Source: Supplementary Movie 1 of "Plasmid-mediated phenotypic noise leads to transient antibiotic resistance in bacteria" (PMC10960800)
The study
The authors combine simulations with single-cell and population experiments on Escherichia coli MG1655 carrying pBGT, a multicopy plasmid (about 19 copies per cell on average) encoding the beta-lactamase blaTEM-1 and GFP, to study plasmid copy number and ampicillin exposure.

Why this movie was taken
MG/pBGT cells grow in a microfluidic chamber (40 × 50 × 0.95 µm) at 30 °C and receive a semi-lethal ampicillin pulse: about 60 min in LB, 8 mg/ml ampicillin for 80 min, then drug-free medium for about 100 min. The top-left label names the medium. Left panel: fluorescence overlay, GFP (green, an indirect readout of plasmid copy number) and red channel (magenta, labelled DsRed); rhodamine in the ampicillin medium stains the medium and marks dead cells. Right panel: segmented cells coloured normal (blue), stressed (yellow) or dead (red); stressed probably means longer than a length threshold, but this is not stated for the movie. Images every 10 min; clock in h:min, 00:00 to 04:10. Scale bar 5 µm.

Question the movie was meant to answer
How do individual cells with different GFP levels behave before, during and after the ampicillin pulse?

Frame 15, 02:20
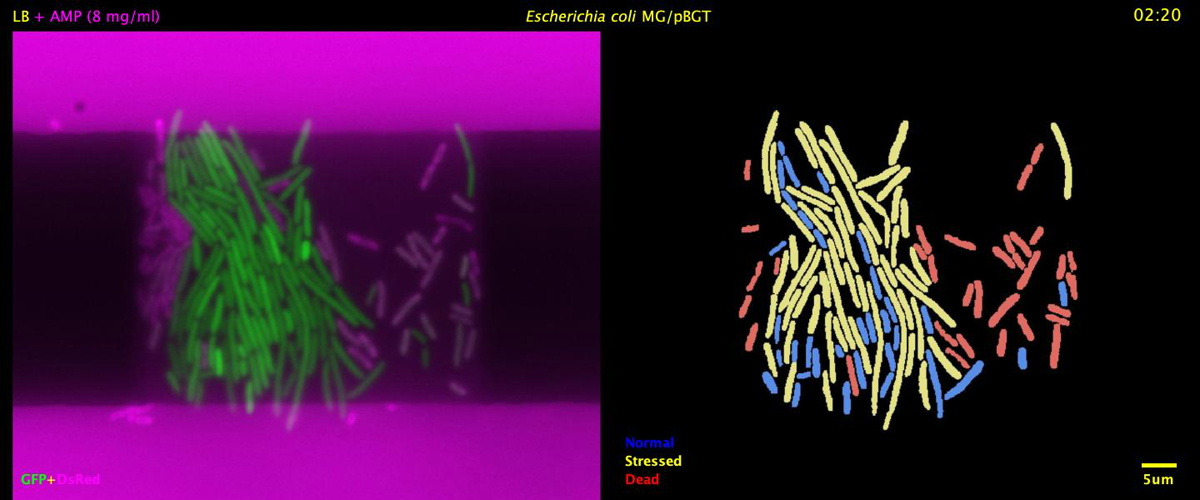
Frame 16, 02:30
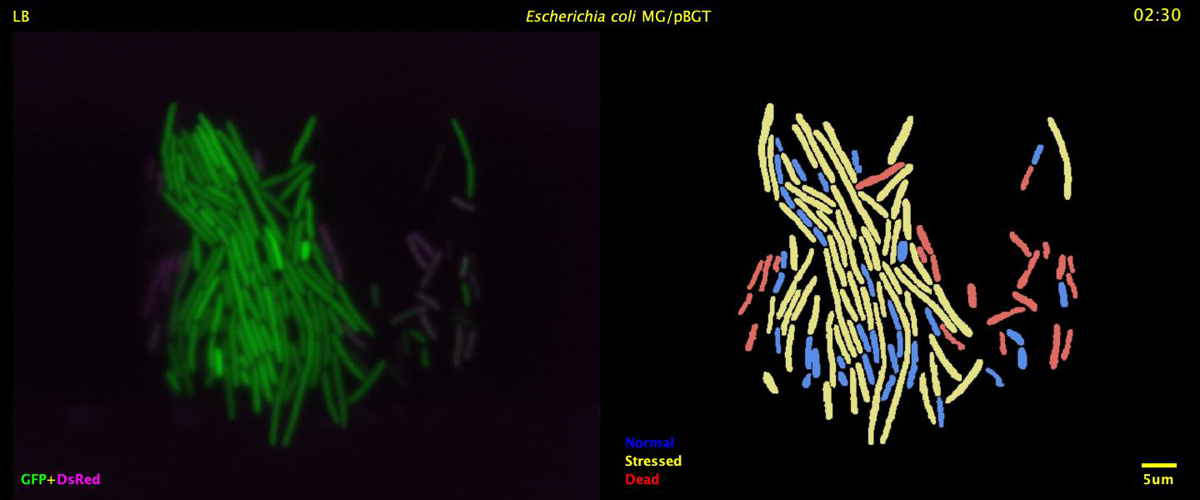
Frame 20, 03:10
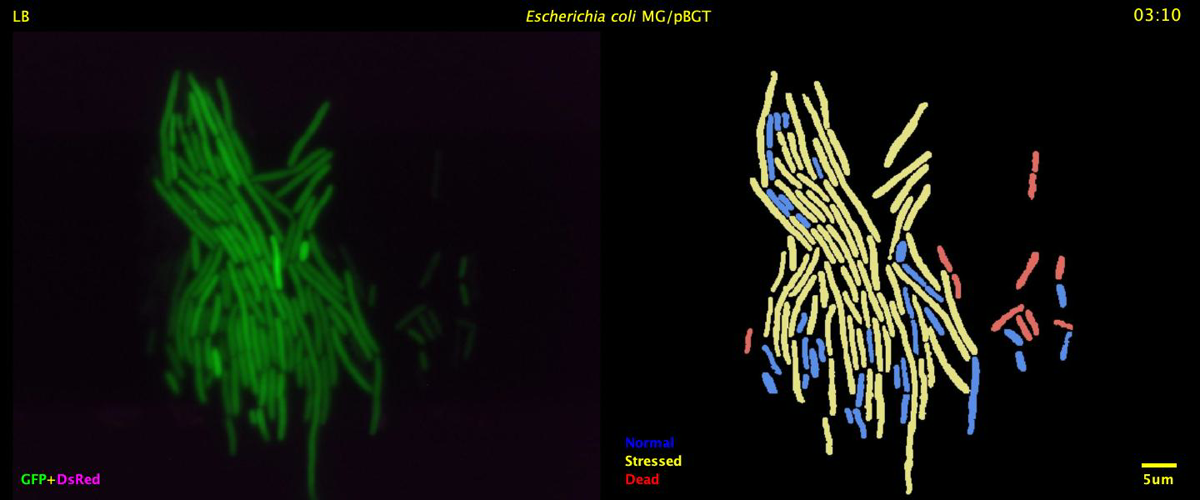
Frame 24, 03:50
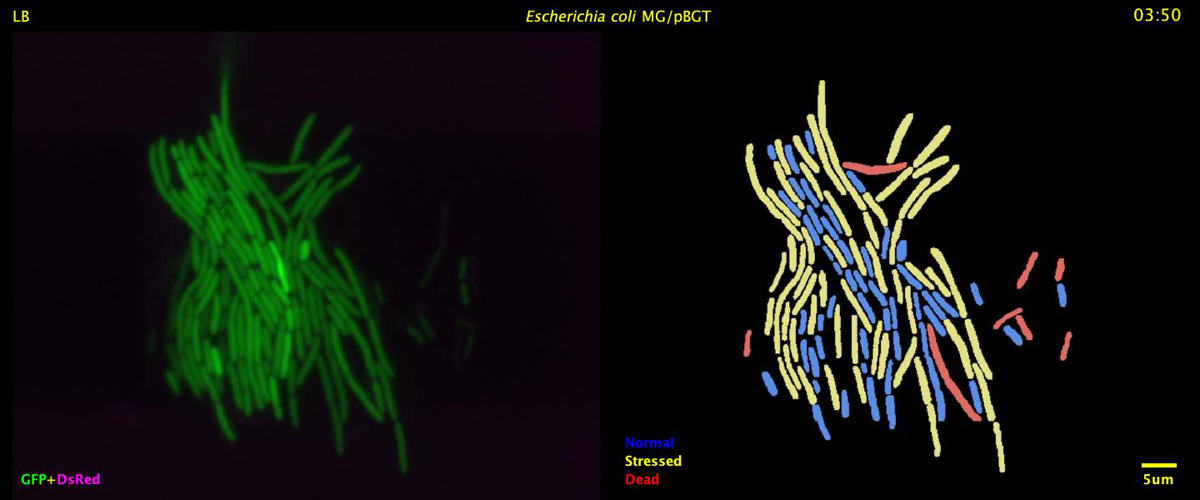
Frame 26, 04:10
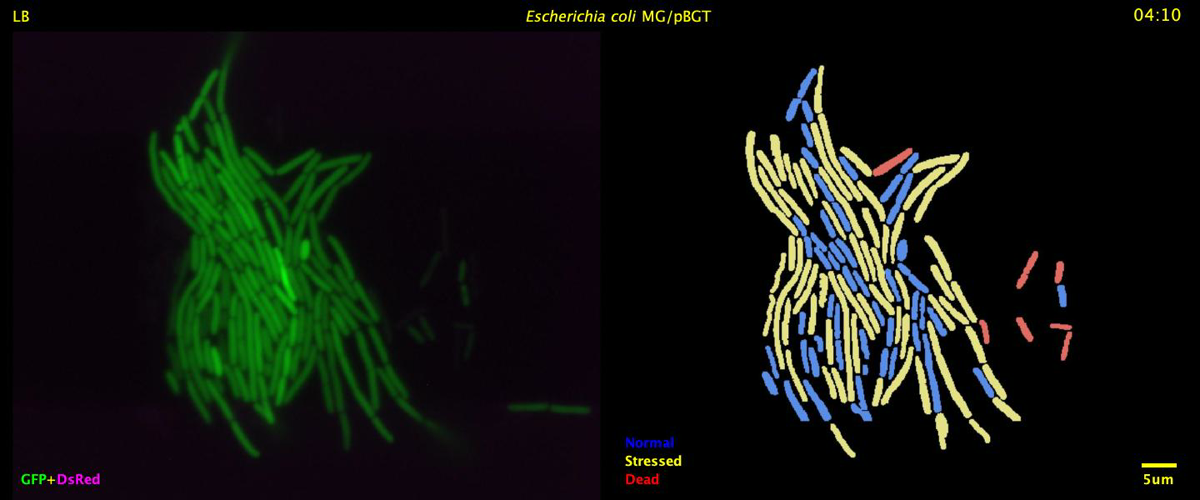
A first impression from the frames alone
Division resumes first in the interior, while edge cells and filaments stay long. Frames: at 03:30-03:50 end-to-end rows of short cells form a contiguous band through the interior, while many peripheral and channel-facing cells remain long. Nutrients and drug washout should favour cells nearest the channels. Inference: the interior may have received a smaller effective dose because surrounding cells hydrolysed ampicillin, may share ancestry and plasmid dose, or may respond to compression. The spatial order is a possible signature of collective protection that GFP alone would not reveal. Segmentation is less certain in dense regions, but gaps in GFP match many boundaries.

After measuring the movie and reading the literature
Middle cells not shown to divide first
After an ampicillin pulse, cells in the middle of one crowded group of bacteria formed a row of short cells, but counts of divisions in that one group did not show that the middle started dividing before the edge.

Ampicillin blocks septation, and surviving E. coli often become long and then cut themselves back to normal size once it is gone. The first reader saw a diagonal row of short cells through the waist of the bright clump, 60-80 minutes after the label returns to LB, and proposed that division resumes first inside, perhaps because outer TEM-1 cells destroy the drug.

The claim needs first-division times for single cells, lineages, a drug readout, more chambers and a non-degrading control. Only the first could be attempted, in one clump, and imperfectly.

The row exists. Dark gaps cross parallel cells at the waist from frame 22. Interior cells are shorter than edge cells at frames 22 and 24 (4.1 against 5.4 um; 4.5 against 5.6 um), not clearly at 23, and the contrast fades by frame 26. The p values (0.008, 0.017) are uncorrected.

That interior cells divide first is not shown. Followed from frame 16, 12 of 34 interior and 11 of 34 edge cells were caught dividing (p 0.69); for already long cells, 10 of 19 and 8 of 19 (p 0.28). All comparisons lean to the interior, none significantly, and more than half of the 34-cell groups were lost. Counted by interval, divisions were 31 of 241 inside and 30 of 241 at the edge, with a ratio anywhere from 0.65 to 1.65. The band interval has 8 of 29 against 3 of 29, p 0.18, or 0.20 allowing for the choice of interval. Enlarged pairs show that some called divisions are doubtful while several at the waist look real, so a modest interior advantage could hide here. Short cells are at least as common at the lower rim as at the waist.

Shielding is not supported. At the end of the pulse interior and edge cells were equally long, though dose was not measured and brightness rises with depth. In the chromosomal TEM-1 movie one frame leans the claimed way, its successor does not, and three others have longer interior cells. That strain also makes the enzyme.

My reading, at about 65%, is scattered recovery with one local run of divisions, by chance or kinship; kinship is untested. The paper reports recovery pooled over position (Fig. 5, S7), and no figure opened plots position. The nearest outside work shows collective protection in beta-lactamase colonies, without division times (PMC8443724). Replicate chambers with corrected lineages would decide.

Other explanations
(a) Real interior advantage from shared ampicillin hydrolysis, about 5%. For: TEM-1 degrades drug; late interior length bias. Against: at pulse end (frame 15) interior and edge lengths are equal, 5.3 vs 5.5 um, rho -0.04; a weak test, since dose was not measured.
(b) Real modest interior advantage from kinship, age or compression, about 10%. None of these was tested.
(c) Own GFP/plasmid dose, about 5%. For: interior cells are brighter (rho 0.46-0.66 from frame 12 on). Against: at frames 22-24 length is unrelated to GFP (rho -0.04 to 0.04). Not excluded, because depth and GFP are confounded.
(d) Loss of edge daughters to the channel while filaments stay, about 10% as main cause. For: filaments reaching past y 410 change between frames. Against: short cells are common at the lower rim. Loss itself was not counted.
(e) Segmentation splits, about 5%. For: masks uncertain in dense areas. Against: gaps seen in raw GFP.

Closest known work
PMC10960800 (opened): the source; recovery from filamentation, pooled over position. Nearest outside paper: PMC8443724 (opened, passages): E. faecalis colonies with plasmid beta-lactamase; resistant cells protect sensitive neighbours beyond one colony's size. Same: collective protection by drug-degrading cells. Differs: agar colonies, no filaments, no division times. PMC4439059 (opened, device passages only): single beta-lactamase cells in microchambers; no division order in what was read. PMC6884588 and PMC12345237: search openings only. Left as new: only the untested idea that division returns first inside a packed TEM-1 clump; nothing established.

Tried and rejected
First segmentation merged touching cells and was replaced. The division counter is imperfect and leans interior even before the drug, so it was kept only as rough evidence. The GFP gap detector finds about 300 gaps in pre-drug frames 1-6 against 56-91 after the pulse, but the early frames include the loose dim half of the field, so this is only a rough positive control. Clustering of dividers: none significant in nine intervals tested, lowest p 0.06. First-division tracking loses most cells.

